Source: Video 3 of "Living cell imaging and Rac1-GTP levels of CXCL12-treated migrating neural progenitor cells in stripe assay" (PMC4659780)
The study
The authors culture neural progenitor cells (NPCs) from E13.5 mouse forebrain and seed them as dissociated single cells on surfaces printed with protein stripes, with or without the chemokine CXCL12, to study cell migration and polarization.

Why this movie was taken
It is the control condition, with stripes of BSA only and no CXCL12. Green is the printed FITC-BSA stripe; red is LifeAct-RFP, transfected into the NPCs and reporting F-actin; blue is Hoechst 33342, labelling nuclear DNA. Single panel, live imaging on a Zeiss system. The caption gives one image every 3 min for 1 h 27 min in total; no clock is printed, and the file has more distinct frames (about 82) than that interval implies, so the time per frame is uncertain. Scale bar 20 µm.

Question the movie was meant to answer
What do the shape and F-actin distribution of an NPC near a BSA-only stripe do over time, and does the cell take on any orientation relative to the stripe?

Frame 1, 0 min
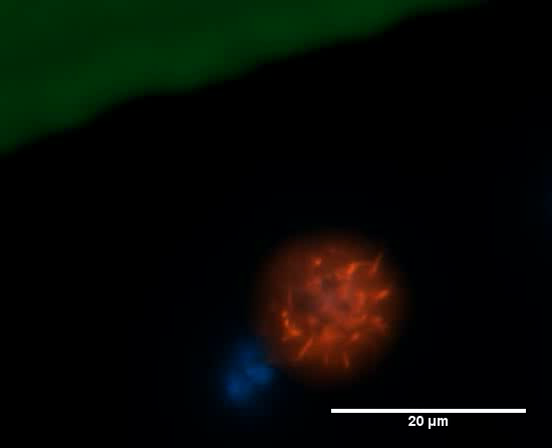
A neural progenitor cell from embryonic mouse forebrain sits alone on the substrate beside a printed BSA stripe. To migrate, such a cell must break symmetry: Rac1 drives Arp2/3-based actin branching at a front, while myosin II contracts the rear. In other work, CXCL12 acting through CXCR4 biases where that front forms. BSA carries no known guidance signal for these cells, so this control asks whether the cell's spontaneous actin dynamics, or the stripe itself, can orient it.

For now the progenitor is unpolarized. It is nearly round, about 13-15 µm across, with no leading process, and its edge lies about 19 µm from the stripe, too far for body contact. LifeAct marks short F-actin rods and puncta, many pointing outward around the periphery. These are probably microspikes, short filopodia or small adhesion-linked bundles near the substrate, as expected in a recently seeded, weakly spread cell. The stripe's edge is sharp in the same image, which fits a focal plane at or near the substrate. The rods are somewhat denser on the side away from the stripe, but one frame cannot show a stable axis. The diffuse halo is probably out-of-focus signal from the rounded cell body.

The lobed Hoechst-stained DNA lies outside the LifeAct signal, so it probably belongs to an untransfected or dying neighbour; the progenitor's own nucleus is not clearly resolved.

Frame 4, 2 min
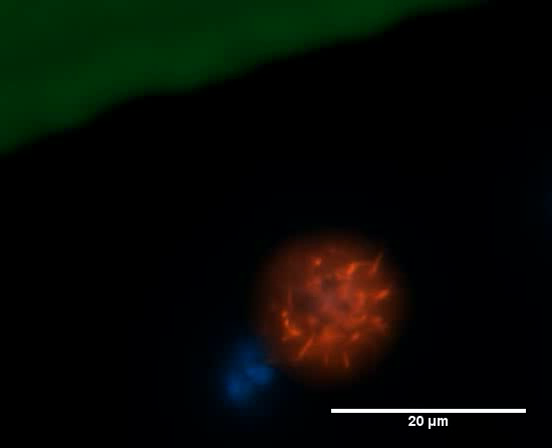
The progenitor did not visibly change: it stays round and unpolarized, with no leading process and no shift toward the stripe. The individual LifeAct-marked rods and puncta, including the outward-pointing ones at the periphery, keep the same positions, lengths and orientations.

The match is as close as the same exposure shown again, with cell, neighbour and stripe all exactly in register. It therefore says nothing about whether the rods are anchored bundles or exploratory filopodia, which in other cells often extend and retract within a minute or so, or about how fast actin is turning over. The slightly denser actin on the side away from the stripe is also just the first image again, so there is still no evidence of a front.

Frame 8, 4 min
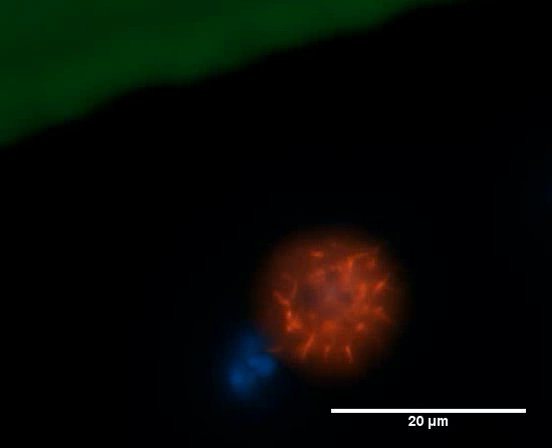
The progenitor is remodelling its F-actin locally while staying round and unpolarized. On the flank nearest the Hoechst-stained neighbour, a LifeAct-marked branch now reaches outward from the actin cluster. A punctum on the stripe-facing side has become a short rod lying along the edge, and an outward-pointing rod on the shoulder facing obliquely toward the stripe has tilted or been replaced, so that an oblique bundle about 5 µm long now runs there. The rods on the side away from the stripe largely persist.

Probably some bundles are assembling, through formin or Ena/VASP-driven elongation, while cofilin and myosin II disassemble or reorient others. Tilting of the rods or of the cell could mimic some of this, but the stripe's edge is as sharp as before, so a focus change is a weaker explanation. Gains and losses are scattered around the cell, so no front is emerging. The cell, neighbour and stripe shift together by about 0.7-0.8 µm, which is stage drift rather than migration. All of this falls in a single step between exposures, about 3 min if the stated interval holds, so the actin can rearrange within that time.

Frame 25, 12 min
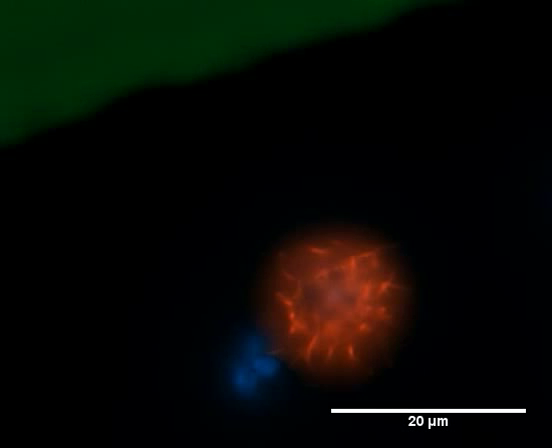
The progenitor keeps rebuilding its peripheral F-actin without breaking symmetry, but more gently than in the step before. Growth is clearest in the short rod along the stripe-facing edge, which lengthens from about 1.7 to 2.6 µm and thins. The LifeAct-marked bundle on the shoulder facing obliquely toward the stripe becomes straighter and sharper without a clear gain in length. On the flank away from the neighbour, a rod gains a fine outward branch. The three outward-pointing rods on the side away from the stripe stay in place.

Growth over several minutes suggests formin or Ena/VASP elongation with fascin-like bundling, and the fixed rods are probably adhesion-anchored; tilting into focus could account for part of either change. Small changes on more than one side, without a broad actin-rich protrusion or body displacement, argue against a front or attraction to BSA. A thin LifeAct-marked process persists toward the neighbour's DNA, perhaps a filopodium or retraction fibre.

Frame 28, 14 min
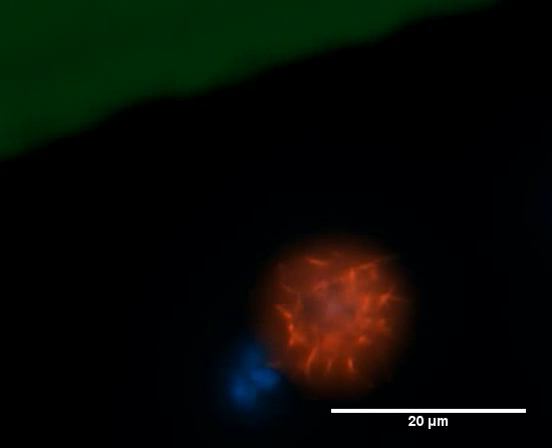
The progenitor mostly holds its existing F-actin architecture, with no sign of a front. The three outward-pointing LifeAct rods on the side away from the stripe, the oblique shoulder bundle and the cluster beside the neighbour all keep their arrangement. Cell, neighbour and stripe move together by a little over 1 µm, so this is stage drift, and the progenitor has not migrated relative to the BSA.

Because the three rods have now outlasted remodelling elsewhere in the cell, adhesion-anchored bundles look somewhat more likely than exploratory filopodia, although no adhesion marker tests this. The short rod near the stripe-facing edge looks slightly longer and the thin process toward the neighbour fainter, but both changes are small enough to be focus.

A faint Hoechst haze lies over the F-actin-poor centre, probably the progenitor's own nucleus out of focus. Actin bundles surround it on several sides, consistent with an unpolarized cell whose contractile and protrusive activity is not yet biased to one side.

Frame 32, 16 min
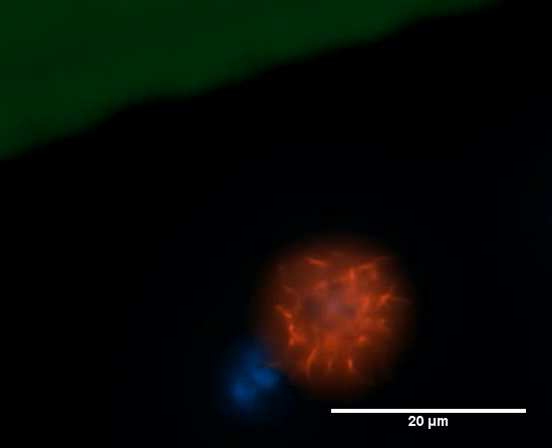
The progenitor did not visibly change: it remains round and unpolarized, with no leading process and no approach to the BSA stripe. Every LifeAct-marked bundle, including the three outward-pointing rods on the side away from the stripe, the oblique shoulder bundle and the fine branch on the flank away from the neighbour, keeps its length and angle.

Even the faint features are the same, including the thin process toward the neighbour's DNA and the Hoechst haze over the F-actin-poor centre. This frame is therefore probably another repeat of the 14 min exposure, and it adds no support for the idea that the three rods are adhesion-anchored; that still rests on their having outlasted real remodelling earlier. Nor does it show that actin turnover has paused.

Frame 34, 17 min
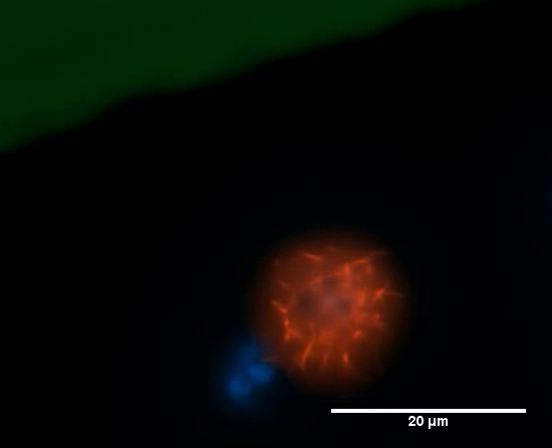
The progenitor holds its F-actin architecture through what is probably a genuinely new exposure, since the cell, neighbour and stripe have all moved together by about 0.7 µm of stage drift. Allowing for that drift, the three outward-pointing LifeAct rods, the oblique shoulder bundle, the branched rod on the flank away from the neighbour and the cluster beside it keep their lengths and angles. Unlike the repeated frames, this persistence counts modestly toward bundles held by adhesions or by cross-linking. It cannot tell those apart, and subunits may still be turning over within a fixed bundle.

The thin process toward the neighbour is still there and no fainter, so its earlier dimming was more likely focus than retraction. Actin bundles still surround the F-actin-poor centre on several sides. With no protrusion and no displacement relative to the BSA, the cell has neither broken symmetry nor oriented to the stripe.

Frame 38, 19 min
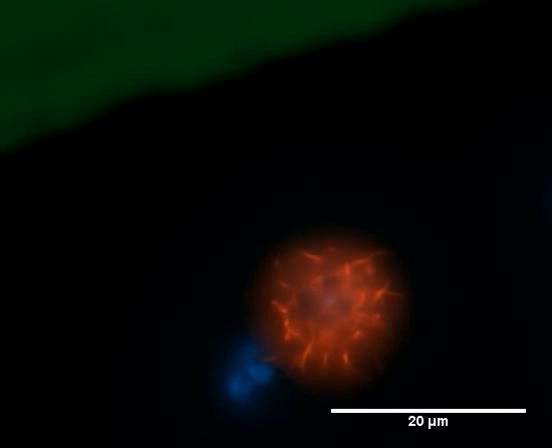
The progenitor did not visibly change: it stays round and unpolarized, with no leading process and no movement toward the BSA stripe. The LifeAct-marked bundles all keep their lengths and angles, including the three outward-pointing rods, the oblique shoulder bundle, the branched rod on the flank away from the neighbour and the thin process toward the neighbour's DNA.

Cell, neighbour and stripe also stay in register, without the small stage drift that marked the 17 min frame as a new exposure. This is therefore probably that same exposure repeated, with slight softening from compression. It adds nothing to the case for adhesion-held or cross-linked bundles, and it cannot show whether actin subunits are still turning over inside them. The control's answer so far is unchanged: local F-actin remodelling has occurred, but no orientation relative to the stripe.

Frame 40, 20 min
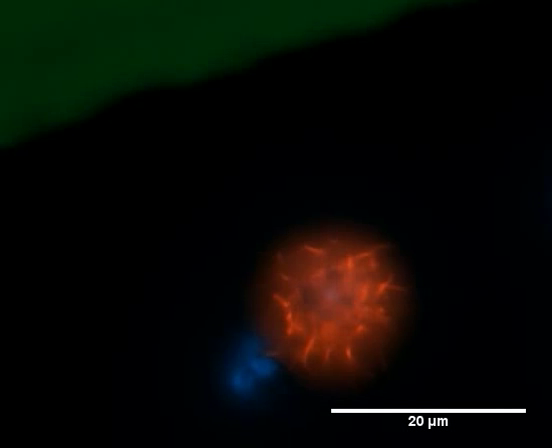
The progenitor keeps its F-actin architecture through another probably new exposure, with only minor changes inside the cell. The cell, neighbour and stripe shift together by about 0.6 µm, again stage drift. Allowing for that, the three outward-pointing LifeAct rods, the oblique shoulder bundle, the branched rod on the flank away from the neighbour and the cluster beside it keep their arrangement. This adds modestly to the case for bundles held by adhesions or cross-linking, with filament turnover inside them still possible.

The middle of the three rods looks slightly fainter and more tilted, and a short bundle inward of the branched rod looks a little longer. The dark patches in the F-actin-poor centre also blur, so a small focus change could explain all three.

The thin process still reaches toward the neighbour's DNA without growing or retracting. No protrusion or approach to the BSA has appeared, so the progenitor remains unpolarized, with no orientation toward the stripe.

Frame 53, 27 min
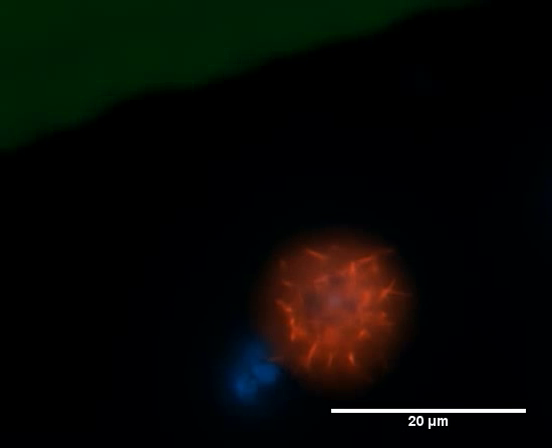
The progenitor keeps most of its F-actin architecture and still has not broken symmetry. The three outward-pointing LifeAct rods, the oblique shoulder bundle, the branched rod and the cluster beside the neighbour hold their arrangement, apart from about 0.5 µm of drift shared with the neighbour and stripe. Bundles that last this long are more consistent with adhesion anchoring or cross-linking than with repeatedly extending and retracting filopodia, although actin subunits may still be exchanging within them.

The middle rod is still present, and the dark patches in the F-actin-poor centre are clear again, which supports focus as the cause of their changes at 20 min. Slight sharpening of the shoulder bundle and stripe-facing rod probably has the same cause, so it is not good evidence of growth.

The thin process toward the neighbour's DNA neither extends nor retracts. Without a protrusion or any approach to the BSA, the remaining rods give the cell local asymmetry but no migratory front.

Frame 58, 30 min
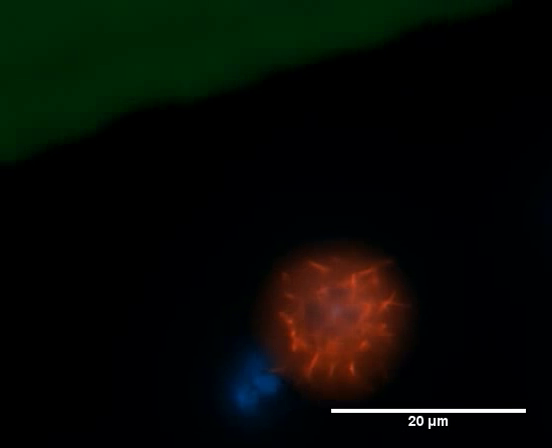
The progenitor carries its F-actin architecture through another real exposure without breaking symmetry. Cell, neighbour and stripe have moved together by about 1.2 µm, so this is stage drift and the cell's distance from the BSA is unchanged. The three outward-pointing LifeAct rods, the oblique shoulder bundle, the branched rod and the cluster beside the neighbour keep their lengths and angles. This again favours bundles stabilised by adhesions or cross-linkers, although subunits could still be exchanging inside them.

The F-actin-poor patches around the central Hoechst haze look slightly broader, and the bundle running inward from the shoulder looks a little longer. Both changes are within what focus and compression could produce, so neither shows that the cortex is clearing or that the bundle is growing.

The thin process toward the neighbour's DNA persists unchanged. Remodelling has been sparse since the growth seen by 12 min, and the progenitor has gained neither a protrusive front nor an orientation to the stripe.

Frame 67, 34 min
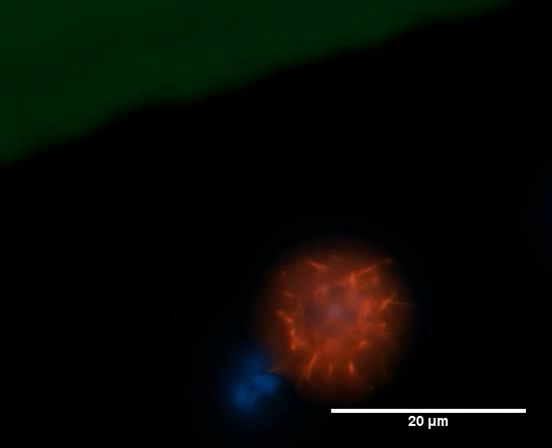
The progenitor holds its F-actin architecture through another new exposure and stays round and unpolarized. In the cluster beside the neighbour, the LifeAct-marked branch that already reached outward keeps its tapering end. On the opposite flank, the branched rod keeps both its side-branch, slightly fainter, and its fine outward tip. The three outward-pointing rods, the shoulder bundle and the process toward the neighbour's DNA also persist.

The small losses of contrast, including a more diffuse look to the F-actin between the rods and the cell centre, fit a slow focus drift: the stripe's edge has been softening gradually since about 12 min. They therefore do not show debranching or loss of cross-links.

Bundles that survive this many exposures are probably stabilised by adhesion or cross-linking, although subunits may still exchange inside them. The cell's distance from the stripe is also unchanged to within about 0.2 µm, so neither a front nor an orientation toward BSA is emerging.

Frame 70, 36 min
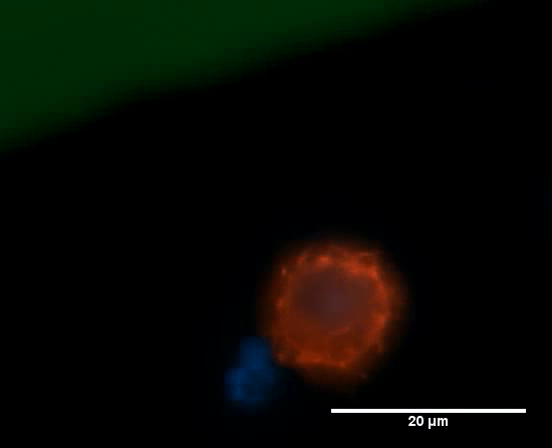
The progenitor now probably shows a different level of the same cell: a cortical F-actin shell around its nucleus, rather than the surface layer of bundles. In one step, the LifeAct-marked rods give way to a nearly continuous, punctate ring enclosing a broad F-actin-poor zone with faint Hoechst signal. The neighbour's DNA lobes and the stripe's edge both blur at the same moment. Because the printed stripe cannot remodel, this points to a focus shift away from the substrate rather than synchronous collapse of the bundles into a contractile cortex, although some real remodelling cannot be excluded. It also suggests that the earlier bundles lay on the underside of the cell, where it can adhere. The loss of the three rods and the process toward the neighbour therefore does not show disassembly or retraction.

The ring fits a cortex of cross-linked actin, probably tensioned by myosin II, keeping a weakly spread cell round. The nucleus lies a little more than 1 µm off-centre toward the BSA, with more LifeAct-labelled cytoplasm on the far side, but one section cannot establish polarity. The cell shifts by about 1 µm and the neighbour and stripe shift the same way; blur prevents an exact comparison, and no protrusion or approach to the stripe is seen.

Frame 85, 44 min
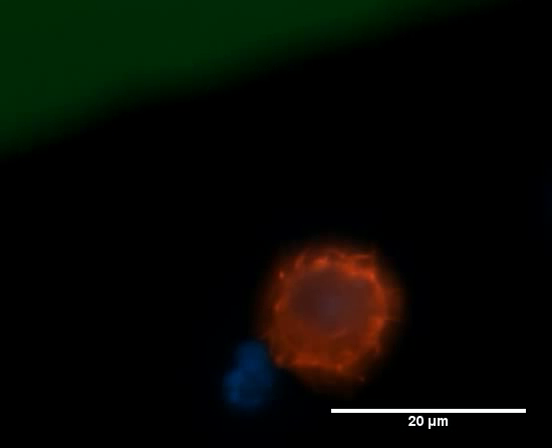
The progenitor keeps its rounded cortical F-actin shell around an off-centre nucleus and still has not broken symmetry. The LifeAct-marked ring holds its size and main puncta, and a short arc beside the nucleus, on the side away from the stripe, persists. A contracting cell would be expected to tighten this ring, so its constant diameter, about 10 µm at its brightest, supports the focus-shift reading at 36 min and suggests a cortex near mechanical balance, probably between actin assembly and myosin II tension.

Fine spikes are now clearer on the stripe-facing edge, on the flank away from the neighbour and faintly toward the neighbour's DNA. They sharpen early and then hold, so they could be microspikes assembling, but small focus changes explain them equally well. They point in several directions, so they do not define a front. The small shift of the cell is matched by the stripe's blurred edge to within about 0.2 µm, so the progenitor has not moved toward the BSA.

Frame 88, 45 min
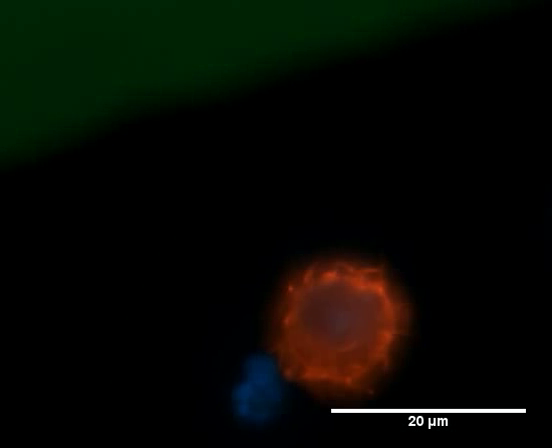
The progenitor keeps its rounded cortical F-actin shell through a new exposure and remains unpolarized. Cell and neighbour jump together by about 1.7 µm in a single step, with the BSA stripe shifting the same way, so this is stage drift rather than crawling. Allowing for it, the LifeAct-marked ring keeps its diameter, its main puncta, the short arc beside the nucleus and the spike on the stripe-facing shoulder. A cortex that preserves both its size and its fine pattern is probably cross-linked and close to force balance, although filaments may still be turning over within it.

The fine spikes on the flanks, including the faint one toward the neighbour's DNA, show no convincing growth or retraction. LifeAct brightness and sharpness hold steady, while the stripe's FITC signal alone drops by about one-sixth; the dimmer edge makes small distances unreliable. The distance to the stripe still agrees to about 0.2 µm, and the progenitor shows no orientation toward BSA.

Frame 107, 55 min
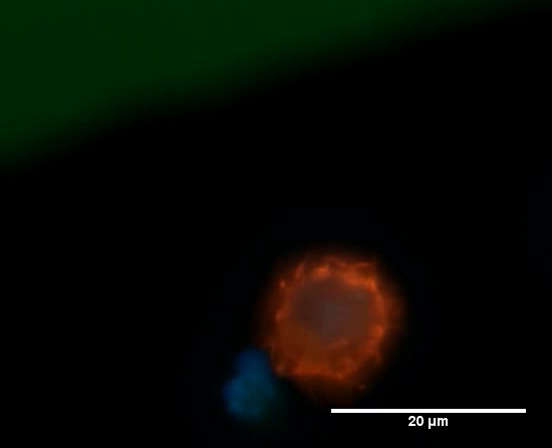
The progenitor and its neighbour begin to gain FITC-channel signal while their shape hardly changes. The rise starts at about 48 min and climbs with each exposure, most strongly over the neighbour's DNA and haze and more weakly across the progenitor. The stripe recovers from its one-exposure dip at 45 min and then slowly dims, so a general brightening cannot explain a rise that continues in the cells alone. In other cells, Hoechst exposed to UV converts to a green-emitting form [PMC6392149], and autofluorescence increases under stress [PMC6092379]. Either could contribute here, as could uptake of FITC-BSA; the movie does not tell them apart.

The LifeAct-marked ring keeps its diameter and puncta. The short arc beside the nucleus looks like a straighter, oblique rod, but the change is slight and could be focus; the cortex on the side away from the stripe is no more continuous than before. Constant ring size again suggests near force balance rather than contraction or spreading. Cell and neighbour move together by about 1 µm, and once the stripe's brightness has recovered its edge follows closely, so this is stage drift. No protrusive front has formed.

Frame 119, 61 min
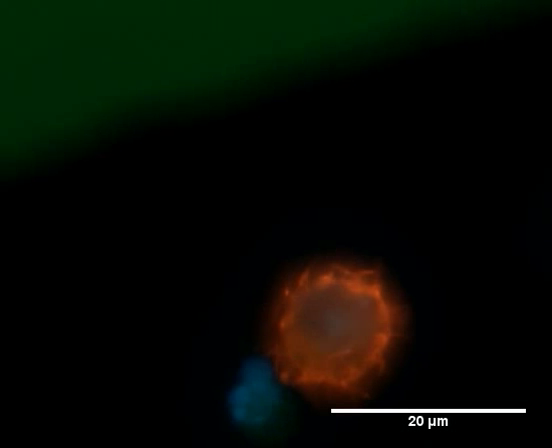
The progenitor holds its cortical F-actin shell and off-centre nucleus and still has not broken symmetry. Cell and neighbour move in two steps of about 0.5 and 0.7 µm, for a net shift of just under 1 µm. The BSA stripe's edge follows in the same direction each time and the cell's distance from it is unchanged to about 0.2 µm, so this is stage drift, and the progenitor has not crawled relative to the stripe.

Through these two new exposures, the LifeAct-marked ring keeps its diameter, its dense arc on the stripe-facing shoulder and the oblique rod beside the nucleus. A cortex this steady is probably cross-linked and near force balance, although its filaments may still be turning over.

FITC-channel signal keeps rising, by about two-thirds in the neighbour and about twofold in the progenitor from a low start, while the stripe's brightness hardly changes. The progenitor therefore shares the neighbour's response, so that signal need not mark a dying cell. Stress autofluorescence, photoconverted Hoechst or internalised FITC-BSA remain possible, and none is tied to any change in F-actin.

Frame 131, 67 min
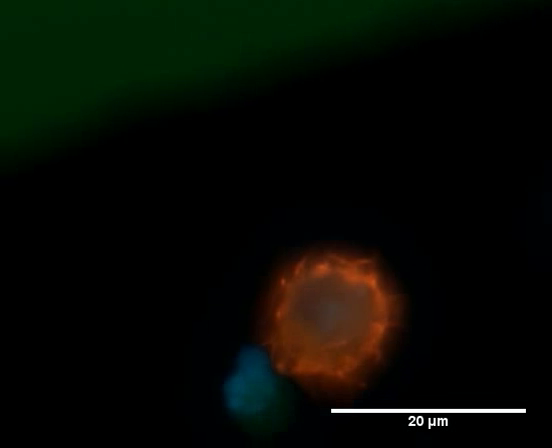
The progenitor keeps its rounded cortical F-actin shell and off-centre nucleus, still with no leading process. Cell and neighbour move little at first, then shift together by about 0.9 µm in the last step. The BSA stripe's edge shifts similarly, so this is stage drift rather than crawling. Through these new exposures, the LifeAct-marked ring keeps its diameter and main puncta, again consistent with a cross-linked cortex near force balance. The oblique rod beside the nucleus persists but loses a little contrast; a slight focus change explains this as well as filament loss.

FITC-channel signal rises further in both the neighbour and the progenitor while the stripe dims by about a tenth, so the cells are brightening relative to the stripe. In the neighbour it covers the DNA lobes and a haze beside them; in the progenitor it spreads across the cytoplasm as well as the nucleus. Photoconverted Hoechst bound to DNA could account for the lobes, but a signal throughout the progenitor's cytoplasm fits autofluorescence or internalised FITC-BSA better. The rise brings no change in cell shape and no orientation to the stripe.

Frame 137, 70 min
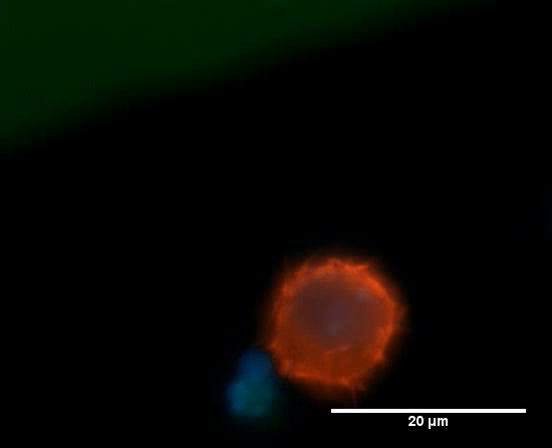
The progenitor probably still has its rounded cortical F-actin shell, now seen closer to its widest level. In one step at the end, the LifeAct-marked ring becomes smoother, brighter and about 1 µm wider, but the outer haze does not expand to match. A focal shift therefore explains this better than spreading or relaxing myosin II tension, although some real cortical rearrangement is possible. The oblique rod beside the nucleus persists, and fine spikes stand out on several sides, probably microspikes or retraction fibres coming into focus. They do not gather into a front.

In the same step a compact Hoechst-bright spot appears within the nuclear region near the stripe-facing shoulder. It may be a chromocentre, the clustered heterochromatin that stains strongly in mouse nuclei, now in focus.

FITC-channel signal drops together in the progenitor, the neighbour and, less, the stripe. A drop this abrupt and shared, arriving with the focal step, is probably a change of exposure or display, not loss of material from the cells. Cell and neighbour move together by about half a micron, while the stripe's dimmer edge recedes; this does not establish migration away from BSA.

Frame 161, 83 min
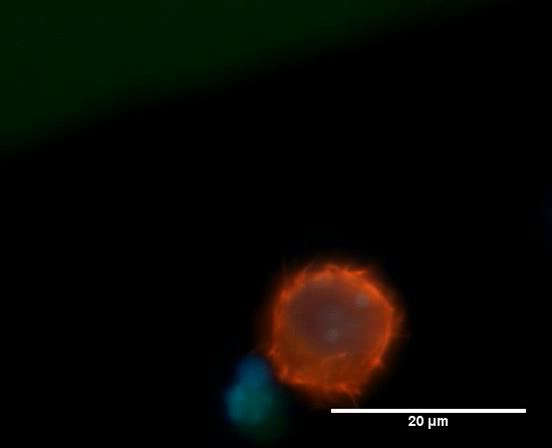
The progenitor ends this stretch as it began, a round cell with a cortical F-actin shell and no migratory front. The LifeAct-marked ring keeps its diameter to within about 0.1 µm, again consistent with a cross-linked cortex near force balance. The fine spikes persist and look crisper on the stripe-facing and far sides; because they sharpen along with the ring, focus explains this better than new assembly. The oblique rod beside the nucleus remains visible.

A second Hoechst-bright spot, near the centre of the nucleus, becomes distinct at about 74 min beside the one on the stripe-facing shoulder. Both stand out in the Hoechst signal while FITC-channel signal in the cell is at its lowest, so chromocentres are more likely than FITC-carrying vesicles, although autofluorescent bodies over the nucleus remain possible.

FITC-channel signal rises sharply in the neighbour and less in the progenitor at about 77 min, then mostly holds in the neighbour, although the stripe dims again. The neighbour's gain relative to the stripe therefore continues, beyond the shared exposure changes. Cell and neighbour shift together by about 0.6 µm, and the cell's distance from the stripe ends where it started. BSA still elicits no visible orientation.

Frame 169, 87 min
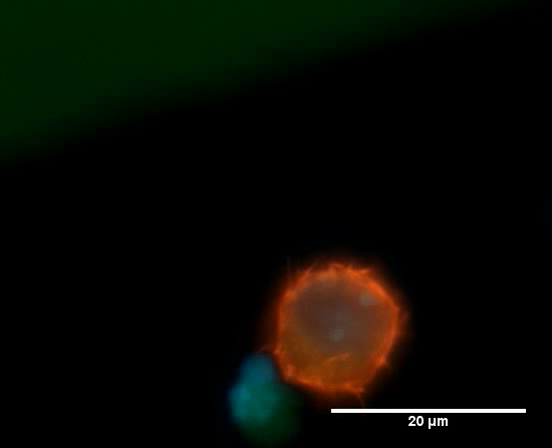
The progenitor ends the recording round and unpolarized, with a cortical F-actin shell around a nucleus set off-centre toward the stripe. Cell and neighbour move together by about 0.7 µm early on and drift partly back, which is probably stage drift. The LifeAct-marked ring keeps its diameter and spikes, and the oblique rod beside the nucleus is still there.

FITC-channel signal then rises in one step in the progenitor, neighbour and stripe. Part of this is probably a shared change in exposure or display scaling. It is not the whole story, because both cells gain proportionally more than the stripe, continuing the rise that began at about 48 min. Within the progenitor it is strongest in the cytoplasm facing the neighbour and away from the stripe, where autofluorescence or internalised FITC-BSA could contribute; over the neighbour's DNA, photoconverted Hoechst could too. The two nuclear-region spots persist, consistent with chromocentres.

In this one cell, F-actin was remodelled locally, but neither a front nor any orientation to BSA appeared. In the study's CXCL12 movie, one progenitor built a broad, spiky F-actin-rich front roughly facing its stripe over the same period. That contrast fits guidance by the chemokine, but one cell per condition cannot establish it.

